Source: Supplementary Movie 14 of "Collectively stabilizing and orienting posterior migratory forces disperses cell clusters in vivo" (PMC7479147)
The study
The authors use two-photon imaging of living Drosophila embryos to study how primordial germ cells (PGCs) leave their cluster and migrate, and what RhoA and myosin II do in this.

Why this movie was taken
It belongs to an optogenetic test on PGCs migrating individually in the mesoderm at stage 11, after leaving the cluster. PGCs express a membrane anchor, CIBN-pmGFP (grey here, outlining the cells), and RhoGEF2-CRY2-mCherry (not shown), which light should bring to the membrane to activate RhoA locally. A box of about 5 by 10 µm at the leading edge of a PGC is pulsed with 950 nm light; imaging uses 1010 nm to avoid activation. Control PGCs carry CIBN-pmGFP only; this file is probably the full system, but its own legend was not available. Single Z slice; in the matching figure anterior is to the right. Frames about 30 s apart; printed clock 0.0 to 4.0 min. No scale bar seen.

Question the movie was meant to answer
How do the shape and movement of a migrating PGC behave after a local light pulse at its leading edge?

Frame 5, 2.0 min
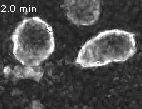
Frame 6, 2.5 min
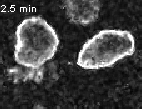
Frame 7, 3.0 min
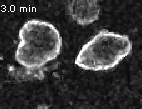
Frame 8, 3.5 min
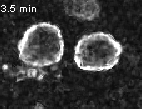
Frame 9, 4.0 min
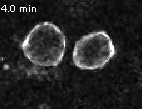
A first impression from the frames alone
The pulsed front responds in two phases: slow creep, then abrupt collapse. Seen: from 1.5 to 3.0 min the anterior limit retreats only by about one-twentieth of the cell length or less per 30 s. It then loses about one-seventh in each of the next two intervals (3.0-3.5 and 3.5-4.0 min). In the first fast interval the posterior point also disappears and the upper posterior flank fills into a blunt face, while the posterior limit barely moves. Known: RhoA activates myosin II through Rho kinase, and contraction can build up before a shape change is visible. Inference: the front may resist contraction until its adhesions or protrusive actin give way, so that RhoA acts through a release threshold rather than shortening the cell in proportion. A shift of section could exaggerate the late step, but it does not easily explain the rear filling in the same interval.

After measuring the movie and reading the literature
Pulsed germ cell shortens late and fast
In the one light-pulsed fly germ cell available, the front stayed nearly still for over a minute and then pulled back within a minute while the pointed tail became blunt, but a smooth curve fits the retreat as well as a sudden release, and part of the late step may come from a shift of the optical slice.

Germ cells crawling through the fly mesoderm were pulsed with light at the front to switch on RhoA. The first reader saw one front creep back and then collapse, with the tail rounding in the same interval, and proposed a release threshold.

The tests that would decide a threshold could not be run or came out against it. There is one pulsed movie, one cell (1 of 1), six post-pulse frames and no reporter for myosin, RhoA or adhesion. A smooth sigmoid fits the front positions better than a hinge with as many parameters (residual 0.2 against 1.1 px2).

The description itself holds. The front loses 1, 2, 7, 16 and 14% of cell length per 30 s. Only the last two losses are larger than the biggest step of the tracked control cell, 7.8%, which moves forward. The tail widens sharply at 3.0-3.5 min, but had been broadening since 1.5-2.0. The printed 1.0 min frame is the 0.5 min image with a box drawn on it, so nothing was imaged between 0.5 and 1.5 min.

The cell mainly shortens: its front loses about 23 px and its rear moves back about 4-5 px. That meets the paper's criterion for reversal, leaving the box, but backward crawling is barely visible.

The main doubt is the optical section. In the two fast intervals the pulsed cell's section shrinks 19%, the unpulsed neighbour's 12%, and a third cell leaves the slice. One of three slices is shown, and a shift of about 2 um could enlarge the step and round the outline. Against a pure artefact, no haze is left where the front was, the neighbour advances while this front retreats, and 0 of 2 control cells retract.

I read it as a delayed, accelerating contraction, exaggerated at the end by the section. That RhoA caused it here is inferred from the paper's counts, 28% of 50 pulses against 4% of 48.

The paper reports reversal and shows 0, 1 and 4 min only; no time course was found. The nearest known result is optoPlexin in osteoblasts: retraction after 2.5 min, a sharp border transition and a response at the far side. The same RhoGEF2 tool in fly epithelium gives a rate that rises and falls smoothly. What is left as new is the time course of one germ cell in an embryo.

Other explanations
1. Release threshold (front adhesion or protrusive actin gives way). About 10%. For: hinge at 2.75 min beats a quadratic, and the largest step coincides with loss of the tail point. Against: a smooth sigmoid with as many parameters fits better, the 2.5-3.0 step is intermediate, the rear changes earlier, n = 1, no force or adhesion signal.
2. Late step mainly a section change. About 25%. For: area falls 19% in the pulsed cell and 12% in the unpulsed neighbour over 3.0-4.0 min, the top cell vanishes, debris pattern jumps; one of three slices 2 um apart is shown; with cells treated as spheres a shift of 1.4-2.4 um would suffice. A tilted teardrop cut elsewhere also looks rounder, so rear filling does not exclude this. Against: no haze remains where the front was (0.3 and -0.7 background SD), and the neighbour's right edge advances while the pulsed front retreats.
3. Spontaneous repolarisation. About 5%: 4% of control pulses gave reversal.

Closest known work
Nearest: PMC5482063 (opened), local optoPlexin at protrusions of migrating osteoblasts: retraction starts 2.5 +/- 0.5 min after illumination, kymographs show a sharp transition of the border, distal protrusions about 75 s later, RhoA signalling needed. Same: delay, then front loss, with a response at the far end. Left as new: only the time course in one germ cell inside an embryo, and blunting of the tail instead of a new protrusion.
PMC6006163 (opened): same RhoGEF2-CRY2/CIBN tool, 950 nm, fly embryo; recruitment within 30 s, constriction rate rises and falls over about 8 min. Differs: epithelium, continuous light.
PMC12113259 (opened): optoPRG gives retraction or protrusion depending on GEF level; a concentration threshold, not a release in time.
PMC9473612 (opened by keyword): RhoGEF2 and cortical flow in fly PGCs; passages found describe no local pulse.
PMC7265309 (opened by keyword): RhoA-driven retraction of dendritic-cell protrusions after microtubule loss.

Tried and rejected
Hinge as evidence for two phases: rejected, sigmoid fits better. Frame timing: frame 3 is a copy but precedes the fast phase; later frames all differ. Threshold choice: 0.05 um or less at 0.2-0.35; 0.4-0.5 broke the outline in frame 4 and were not used. Horizontal drift: debris correlation 0.4 px or less, though single bright spots jitter by up to 6 px, so drift is excluded only coarsely; the neighbour and the pulsed front move in opposite directions. Display scaling varies, so intensities were not interpreted. Left control cell areas after 2.5 min discarded because of haze. Control circularity at one threshold set is noisy (0.65 in one frame) and was not used.

